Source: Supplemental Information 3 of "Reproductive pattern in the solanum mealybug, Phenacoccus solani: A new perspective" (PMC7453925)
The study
The authors observe adult females of Phenacoccus solani, a scale insect that reproduces without males and whose birth mode is debated, and examine what they deposit using stereomicroscopy, electron microscopy and RNA sequencing.

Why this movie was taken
It is the direct real-time record of oviposition by an adult female, part of the basic description of laying. There is no genetic modification and no fluorescent marker; colours are those of the magnified insect. Single view: a Nikon-labelled monitor showing the magnified image, apparently filmed with a hand-held camera, so the monitor casing and buttons are in frame and framing and magnification can shift; a pointer arrow is on the screen. In the paper, females were watched between two concave glass slides under a Nikon SMZ1500 stereomicroscope; it is not stated that this clip used that set-up. Stated recording time is 2 min 8 s; many frames are repeats. No scale bar or printed clock; adult females are about 0.9 mm thick.

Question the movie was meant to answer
What does the female do around the time of laying, and at what stage (egg, nymph or something in between) does what she produces leave her body?

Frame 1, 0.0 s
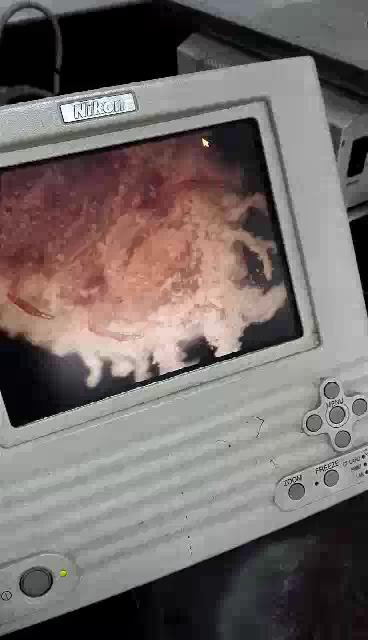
This is an adult female solanum mealybug, a soft-bodied scale insect that reproduces without males. In mealybugs generally, eggs mature in many short ovarioles and pass through the oviducts to the vulva, a slit on the underside near the tip of the abdomen. Muscles of the reproductive tract and body wall, helped by haemolymph pressure, would be expected to push each one out. If embryos develop while still inside the mother, what emerges could be an early egg, an egg holding a nearly finished embryo, or a free nymph. The movie tests this by watching the moment of exit: is there a smooth, closed shell, or are legs and antennae already free?

At the start, the female's soft, pinkish body wall is visible, dusted with pale wax and fringed with blunt wax tufts. Glands in the cuticle secrete this wax, which in mealybugs limits water loss and wetting. Slender, darker, apparently jointed structures near the margin are probably legs, suggesting that we see her underside. I cannot place the vulva confidently, and no egg or nymph is clearly emerging. The rounded, paler central region may be swollen abdomen, but one frame cannot show whether she is contracting, so laying has not yet been demonstrated.

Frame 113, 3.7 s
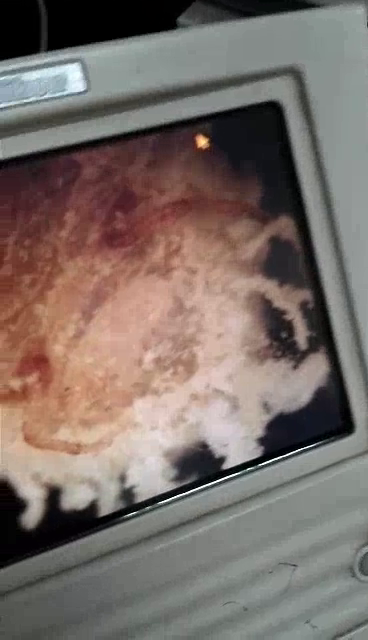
The female has not visibly begun to push anything out; she is holding still, and her apparent enlargement is only the camera moving closer. The wax tufts keep their shapes and spacing, and neither leg flanking the central region takes a clear step. Contractions of the reproductive tract could be under way inside without showing through the body wall at this resolution.

The closer view strengthens the reading that this is her underside: two slender legs arise from darker bases on opposite sides of a pale, rounded area and curve toward the waxy end. They are probably the hind pair, which would make the area between and behind them the abdomen, with the vulva somewhere near its waxy tip. The pale oval there could be swollen abdominal wall over maturing eggs, but it shows no free edge, shell or appendages of its own, so I would not call it an emerging egg. The stage at exit remains open.

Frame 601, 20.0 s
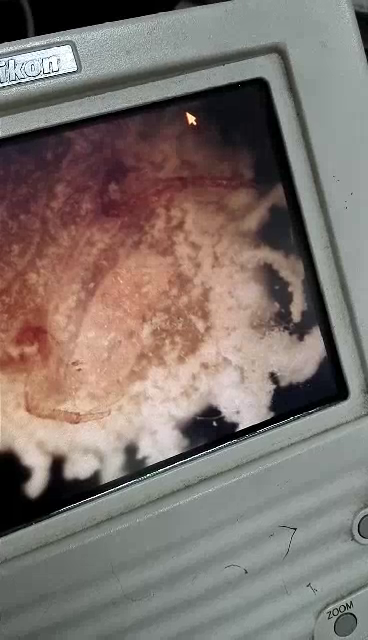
The female is probably stretching her abdomen slightly, although no birth is visible. From about 10 s two small dark marks show near the outer end of the pale oval, one toward the bend of the nearer leg and one farther tailward. Between about 16 and 20 s the mark nearer the leg slides tailward relative to that leg by about a quarter of the spacing between them. The wax at the tail margin shifts the same way by roughly half as much, so part of this is the abdomen lengthening, or the leg being drawn headward, rather than the oval moving alone. The oval's headward edge and the dark groove beside it are also clearer, which better focus may explain.

One possibility is an egg, or an embryo still in its membrane, lying against her underside, in which case paired marks at one end could be eyespots. The other is a fold of abdominal wall with pigment on it, bulging as body-wall muscles shift haemolymph. Separate legs or antennae cannot be made out. Neither exit from the vulva nor the stage at exit is established yet.

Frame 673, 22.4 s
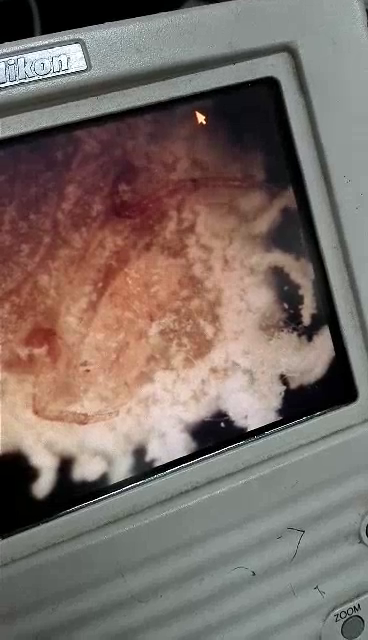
The female has delivered nothing in these two seconds, and the oval between her hind legs stays in place. The dark mark beside the nearer leg keeps its position relative to that leg, and both legs and the wax tufts hold still, so nothing has slid toward or away from the vulva. The oval loses its pale sheen, first toward one end and then along most of its length, and its headward edge becomes less distinct.

A slight change in the angle at which the surface reflects light could do this, through abdominal muscles moving haemolymph or an embryo shifting under a thin covering. The picture as a whole also darkens somewhat over the same interval, although the neighbouring wax does not, so a change of exposure or lighting probably contributes. The loss of sheen is therefore weak evidence for movement, and it does not decide between an egg, an enclosed embryo and a fold of abdominal wall. No vulval opening, shell or free appendage is visible.

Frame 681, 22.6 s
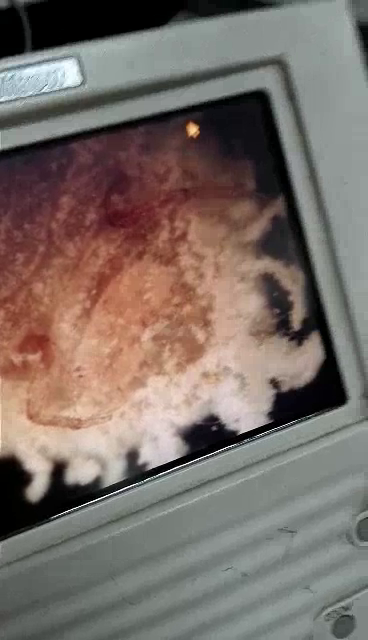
The female makes no visible movement in this fifth of a second. Both hind legs, the pale oval between them, the brownish patch on its tailward side and the wax tufts keep the same arrangement relative to one another. The farther leg looks fainter only because the picture blurred as the camera shifted; its base and curve are unchanged, so she has not drawn it in. Nothing emerges near the waxy tip of the abdomen.

So brief a pause cannot rule out slow contraction of the oviducts or body wall, which could take seconds to show at the surface. Blur alone alters outlines and fine contrast this much, which is a further reason not to read the oval's lost sheen as a contraction. The oval's identity and the stage at exit both remain open.

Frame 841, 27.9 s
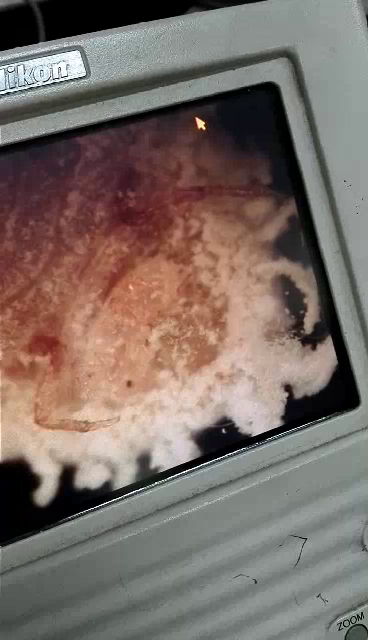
The oval between the female's hind legs lies almost still, and the two dark marks at its outer end make it look more like an enclosed embryo than abdominal wall. The mark near the bend of the nearer leg keeps its place relative to that leg throughout. At 27.9 s it is faint but still there, while the mark farther tailward has become sharp. Both had been visible earlier, with nearly the same spacing, so this is a change in which of them is in focus, not one spot rolling out of view as another appears.

Two dark marks of similar size, at one end of a smooth body and a constant distance apart, would suit the pigmented eyespots of a well-developed embryo. Pigment on the mother's cuticle, or debris, remains possible. No limb is visibly free, and passage through the vulva has not been seen.

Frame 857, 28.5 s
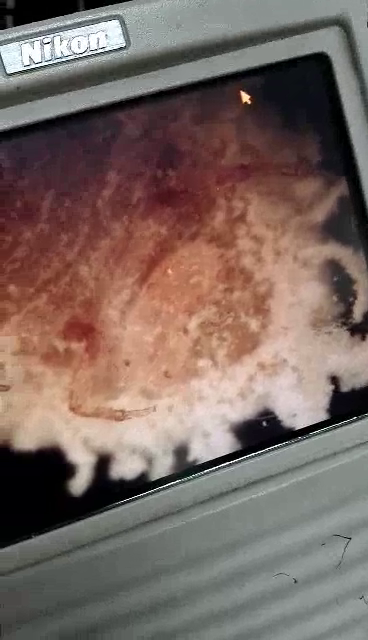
The female and the oval between her hind legs show no clear movement over this half-second. The nearer leg, the wax tufts and the oval's headward edge keep their relative positions, and nothing emerges at the waxy tip of the abdomen.

The pause does help to read the dark marks. Two are visible together near one end of the oval, a fainter or stronger one toward the bend of the leg and another farther tailward. Their spacing stays constant while their contrast varies with focus, so they behave as a fixed pair.

A fixed pair at one end suits the eyespots of a well-developed embryo seen through a thin covering, since the eyes of first-stage mealybugs are small, paired and pigmented. Paired marks on the mother's own cuticle remain possible. Limbs freeing themselves, or passage through the vulva, would be more decisive, and neither is visible.

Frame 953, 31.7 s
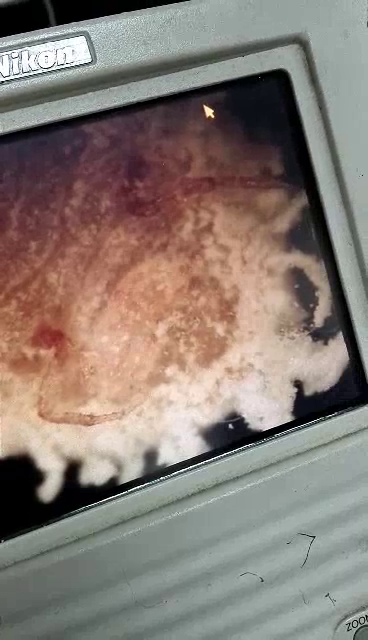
The oval between the female's hind legs stays nearly in place, and nothing is being delivered. The mark near the bend of the leg keeps almost the same position, creeping outward at most slightly toward the end of the interval. Its partner is faint but still at the same distance, so there is no sign of rolling. The oval's headward border and the dark groove beside it soften after about 30 s, and the surface becomes paler. The whole scene brightens from about 29 s, including the wax, so exposure or focus probably accounts for much of this, although the oval brightens most.

The resemblance to the loss of definition between 20.0 and 22.4 s is therefore not good evidence for a repeated squeeze by the mother or flexing by an embryo. Slow pressure in the reproductive tract could be building without showing. Neither leg steps, no limbs come free, and passage through the vulva remains unseen.

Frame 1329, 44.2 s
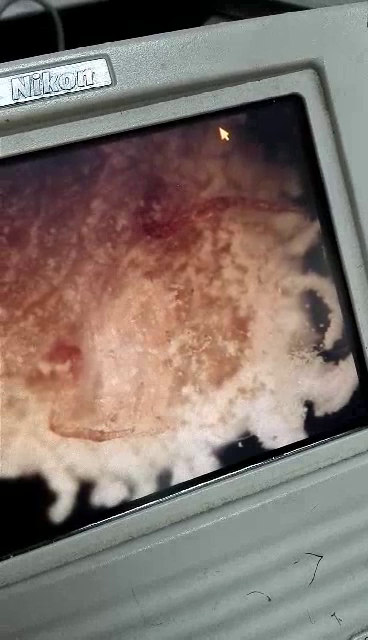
The enclosed embryo now makes its first clear advance, its marked end sliding outward between the female's hind legs. From about 32 to 43 s the mark nearer the leg moves outward by roughly seven-tenths of the spacing between the marks, while its partner moves somewhat less. The line joining them swings by nearly 20 degrees, and the oval's long axis swings with it, from slanted to almost straight outward. The spacing hardly changes, so this is a rigid body sliding and pivoting in one plane, not rolling. The nearer leg keeps its bend and the nearby wax shifts far less, so camera or body movement does not explain it.

A fold of abdominal wall would not carry two fixed marks along like this, so paired eyespots on an embryo, with the head leading, become the best explanation. Maternal squeezing or the embryo's own muscles could drive the advance.

Faint lengthwise streaks now show near the marked end. They could be legs or antennae folded against the body, or creases in a covering membrane. No appendage is clearly free, and because the vulva is hidden I cannot tell how much of the body has passed through it.

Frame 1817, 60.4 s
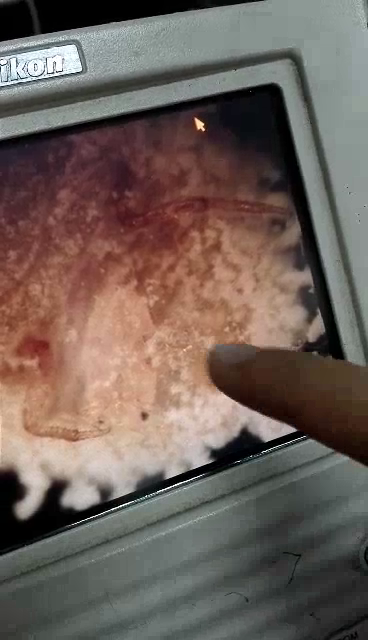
The embryo pauses, then is carried tailward as the mother's abdomen probably stretches. From about 43 to 57 s both eyespots stay fixed relative to the nearer leg, one beside its outer segment and the other just beyond its tip. The tailward one becomes a strong spot from about 50 s, but its place does not change, so that is focus rather than turning back. From about 57 s both eyespots slide tailward together, by about a quarter of their spacing by 60.4 s.

Over the same seconds the waxy tail margin shifts tailward relative to the leg. The long curled wax tuft moves toward the edge of view, and the brownish patch grows clearer as wax parts over it. The mother's abdominal tip therefore seems to be extending or relaxing, which would carry the embryo along and might open the exit. A shift of the whole animal against the glass is another possibility.

The oval's tailward border is also sharper, consistent with a separate, rounded body. The earlier lengthwise streaks have not become recognisable limbs. Neither release nor the vulva is visible, and a pointing finger now hides some tailward wax.

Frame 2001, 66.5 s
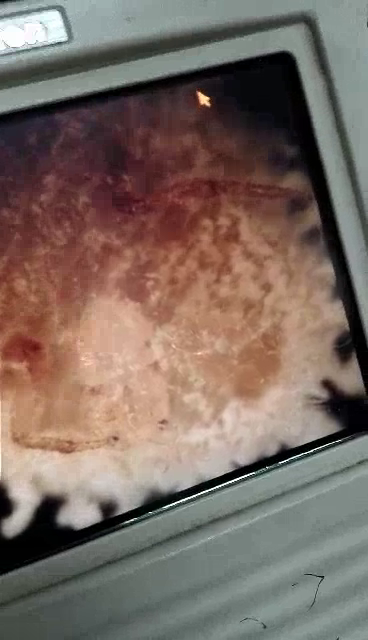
The embryo's head keeps sliding tailward and now clears the mother's leg. The eyespot nearer her leg passes along its outer segment until, by about 64 s, it stands just beyond the tip, and the tailward eyespot moves the same distance. Their spacing is unchanged, so the pair comes into clearer view by sliding out from beside the leg, not by rolling. The leg keeps its bend. The wax margin opens further at the same time, so the mother's lengthening abdomen probably contributes, but the eyespots move somewhat more than the brownish patch does. The embryo may therefore also be advancing under her muscular pressure or its own effort.

From about 62 s a short dark line lies close beside the tailward eyespot. An antenna folded at the edge of the head would lie there, and a crease in a covering membrane would look similar. The oval's trailing end looks rounder and paler, and faint creases run across the head half; softer focus by 66.5 s may exaggerate them.

No limb lifts free. The brownish patch, uncovered as the finger withdraws, shows no emerging body, and the vulva remains unseen.

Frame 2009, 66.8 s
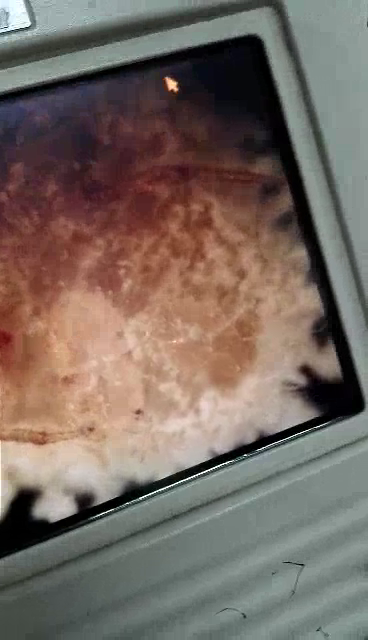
The enclosed embryo and the mother make no visible movement in this third of a second. Both eyespots keep their spacing and their places relative to the nearer leg's tip, and the oval's rounded, pale trailing end and the faint creases across its head half are unchanged. The whole animal has shifted together because the camera moved, and the farther leg's fainter outline is probably blur.

The embryo is therefore holding the position it reached in the last slide, at least briefly. That fits advance in bouts separated by pauses, although the interval is too short to rule out slow squeezing by the mother. The mark beside the leg tip is unlikely to belong to the leg itself, because over the last few seconds it travelled along the leg in step with its partner. No limb lifts free, and nothing emerges near the brownish patch.

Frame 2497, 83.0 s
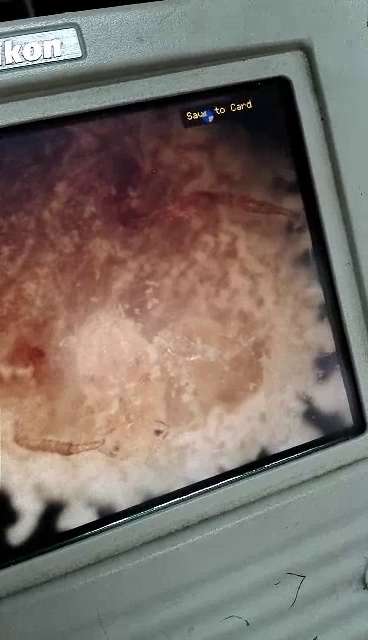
The embryo keeps its head outermost, and fine appendages now seem to lie loose beside it. The monitor picture is probably held still during image capture, from about 70.5 to 78.7 s, because the eyespots and leg keep exactly the same places and then jump together in a fraction of a second. So the stillness over those seconds says nothing about rest. After the jump both eyespots lie slightly farther outward relative to the mother's nearer leg, and a clear gap separates the nearer one from its tip.

A fine V now stands beside the tailward eyespot, and a slender, double-edged line runs past the other, just outside the leg tip. That second line shortens and shifts between 80 and 83 s, which a fixed fold would not readily do. In first-stage mealybugs the antennae arise at the head margin close to the eyes, so a line at each eye suggests a pair of antennae unfolding; forelegs or wrinkles in a splitting membrane are alternatives.

The mother's legs hold still. Paired eyespots, and so a well-developed embryo, are now much more likely than maternal pigment. Full release and the vulva remain unseen.

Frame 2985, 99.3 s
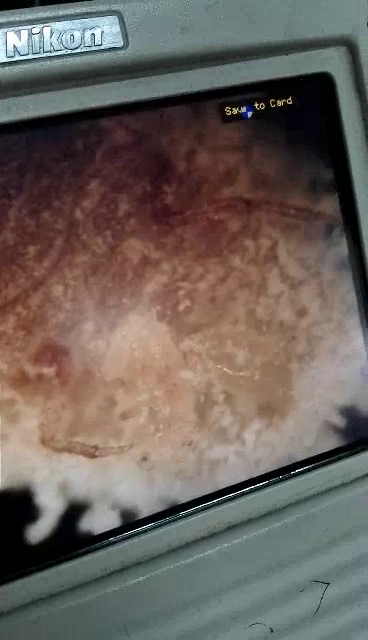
The embryo's head has probably edged farther outward, though it is not visibly free of the mother. Through about 91 s both eyespots hold their places relative to the nearer leg, with the small V beside the tailward one and fine lines beside the other. From about 92 to 98 s poor focus and a camera shift hide most of this detail. When it sharpens at the end of the interval, both eyespots lie farther outward, by about a fifth of their spacing, and the nearer one now stands clear outside the line of the leg.

Maternal squeezing or the embryo's own effort could produce this step, but its timing within the blurred seconds is unknown. The pale, domed trailing end looks narrower and faintly streaked, which may be focus rather than a change of shape.

The lines beside the eyes have neither lengthened nor waved clearly, so antennae are still a suggestion. At about 94 s another leg briefly shows farther headward along the same margin, supporting the nearer leg as a hind leg and the oval as lying beneath her abdomen. No limb clearly lifts free, and exit from the vulva remains unseen.

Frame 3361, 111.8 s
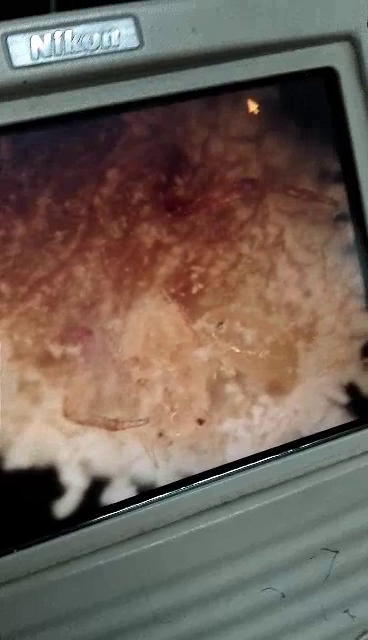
The embryo's head edges outward again, and a slender appendage now seems to project past it. Until about 104 s both eyespots and fine lines beside the tailward one are clear. From about 106 to 111.8 s both eyespots move slightly farther outward relative to the mother's nearer leg, which keeps its bend, and the tailward one ends as a compact dot without the lines. From about 108 s a thin, straight rod extends from near the eyespot beside the leg out over the wax. Its place at the head margin suits an antenna or a foreleg of the young one, but a wax strand is not yet excluded.

Meanwhile the brownish patch becomes recognisable as a rounded, translucent body with its own smooth headward outline, crossed by a bright thread. From about 102 s a single dark mark shows at its inner end. It could be a second offspring with one eye in view, or the mother's own terminal abdominal lobes exposed as the wax parted, with a spot of pigment or debris. Its sudden clarity owes something to improved focus.

The vulva is still not visible, so I cannot say whether the first embryo has left it.

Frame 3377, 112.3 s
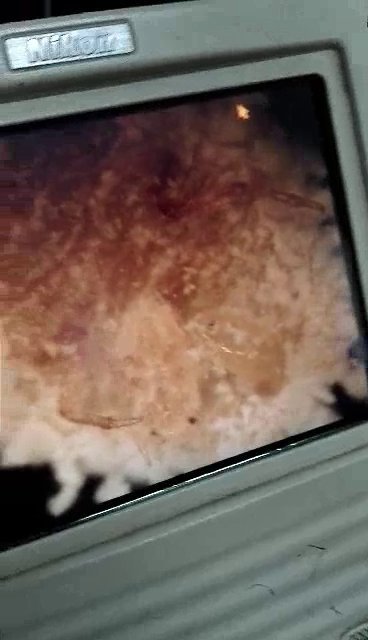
The embryo and the mother make no visible movement in this half-second. Both eyespots keep their spacing and their distance from the tip of the mother's nearer leg, and the oval still tapers to the same pale trailing end. There is no sign of an expulsive push, although a slow contraction of the oviducts or body wall could easily go unnoticed over so short a time.

The slender rod beside the head also stays put, and its form is now more telling. It has two parallel edges and a blunt tip, much like a smaller version of the mother's own leg, whereas the wax around it is fluffy and irregular. That favours an antenna or foreleg of the young one lying over the wax. A resting appendage need not wave, so its stillness for half a second says little. The brownish patch keeps its outline and releases nothing. The embryo appears well developed, with one appendage probably already outside its covering; its exit through the vulva remains unseen.

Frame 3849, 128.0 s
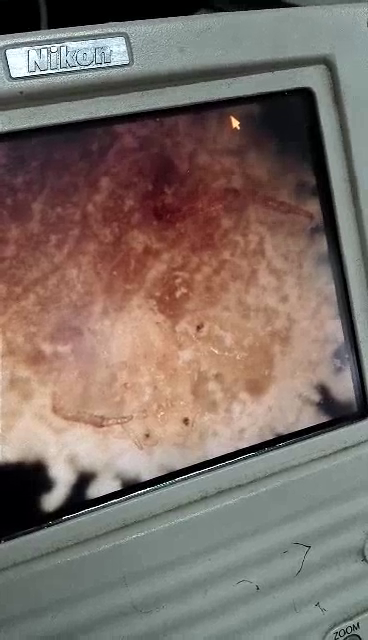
The young one now appears to move a free appendage, although the movie ends before it separates from its mother. The slender rod beside the head proves to be elbowed. At about 112.5 s and again at 115–116 s a second limb segment runs from its base back to the head. Between about 114.5 and 117.5 s its tip draws back toward the nearer eyespot by up to four-tenths of the eyespot spacing, then rests there. The mother's leg beside it stays still. A jointed rod that moves independently of her leg is probably an antenna or foreleg, lying outside any close-fitting membrane. A limb of an earlier-born nymph hidden beneath her is a weaker alternative.

On the other side of the head, paired fine lines appear beside the tailward eyespot around 115 s and again after 122 s, as a second appendage coming in and out of focus might. The eyespots bob outward slightly at 116–118 s and settle back, so there is no sustained push.

The mark at the inner end of the brownish patch keeps its place beside the bright thread. It could be an eye of another offspring, maternal pigment or debris.

The vulva is never visible. The body beneath her looks like an almost complete nymph that has begun to free its limbs, but whether a membrane came off before, during or after exit is unproven.

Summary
An adult *Phenacoccus solani* female, probably seen from below, has a pale oval body between her presumed hind legs. It carries two dark marks at its outer end, visible from about 10 s, which are probably eyespots. Their spacing stays nearly constant throughout, so the body does not roll. It advances head first, in bouts. From about 32 to 43 s the eyespot nearer her leg slides outward by about seven-tenths of the spacing, and the body pivots by nearly 20 degrees. It pauses until about 57 s, then slides tailward by about half the spacing by 65 s as the mother's waxy tail margin shifts the same way, and edges outward again later. By the end the eyespots lie beyond the leg tip, and the body as a whole has moved outward by perhaps a third of its visible length relative to that leg.

Fine lines appear beside both eyes by 79 s. From about 108 s a slender rod projects past the head; it shows an elbow, and its tip draws back between about 114.5 and 117.5 s. The mother's legs take no step. The monitor picture is probably frozen from about 70.5 to 78.7 s, and blur hides detail from 92 to 98 s. No complete separation is visible.

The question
The movie answers this in part. Around the presumed laying the female does not step. Her abdominal tip and its wax shift tailward, most clearly from 57 to 65 s, while the young one advances beneath her. What she is delivering is not an early egg. It has paired eyespots, and probably an elbowed, moving antenna or foreleg outside any close-fitting covering by 116 s. The best reading is an embryo at or near hatching, with the head leading. The vulva is never visible and no shell or membrane can be followed, so it remains unproven whether it left her body still wrapped and unfolded its limbs afterwards, or emerged with them free. Other work makes either plausible. *Phenacoccus* is listed among the mealybugs with complete ovoviviparity, and a chorion is said always to be present in ovoviviparous scale insects (PMC8354988). In the related *P. solenopsis*, 96.5% of offspring were produced as crawlers, and eggs, when laid, hatched within two hours (PMC3016965).

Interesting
1. The young one advances in bouts separated by pauses, while its mother's legs hold still. The 32–43 s advance comes with little shift of her wax, but the 57–65 s slide is partly shared with her tail margin. I am fairly sure of the bouts and unsure of the cause. Steady filming with marks on the mother's cuticle would separate her squeezing from the embryo's own effort, and embryos dissected out and kept moist would show whether they move alone.

2. A jointed appendage seems to unfold while the body is still beneath the mother, which would mean that hatching overlaps with laying. My confidence is moderate, because the rod could belong to an older nymph hidden below. Filming births from below at higher magnification, with electron microscopy of young fixed at this moment, would show whether a membrane is splitting.

3. The brownish patch becomes a rounded body with one dark mark from about 102 s. It could be a second advanced offspring, implying delivery in quick succession, or the mother's own abdominal tip. My confidence is low. Following the mark until the young walk away, or clearing females and staining nuclei to count mature embryos, would decide.

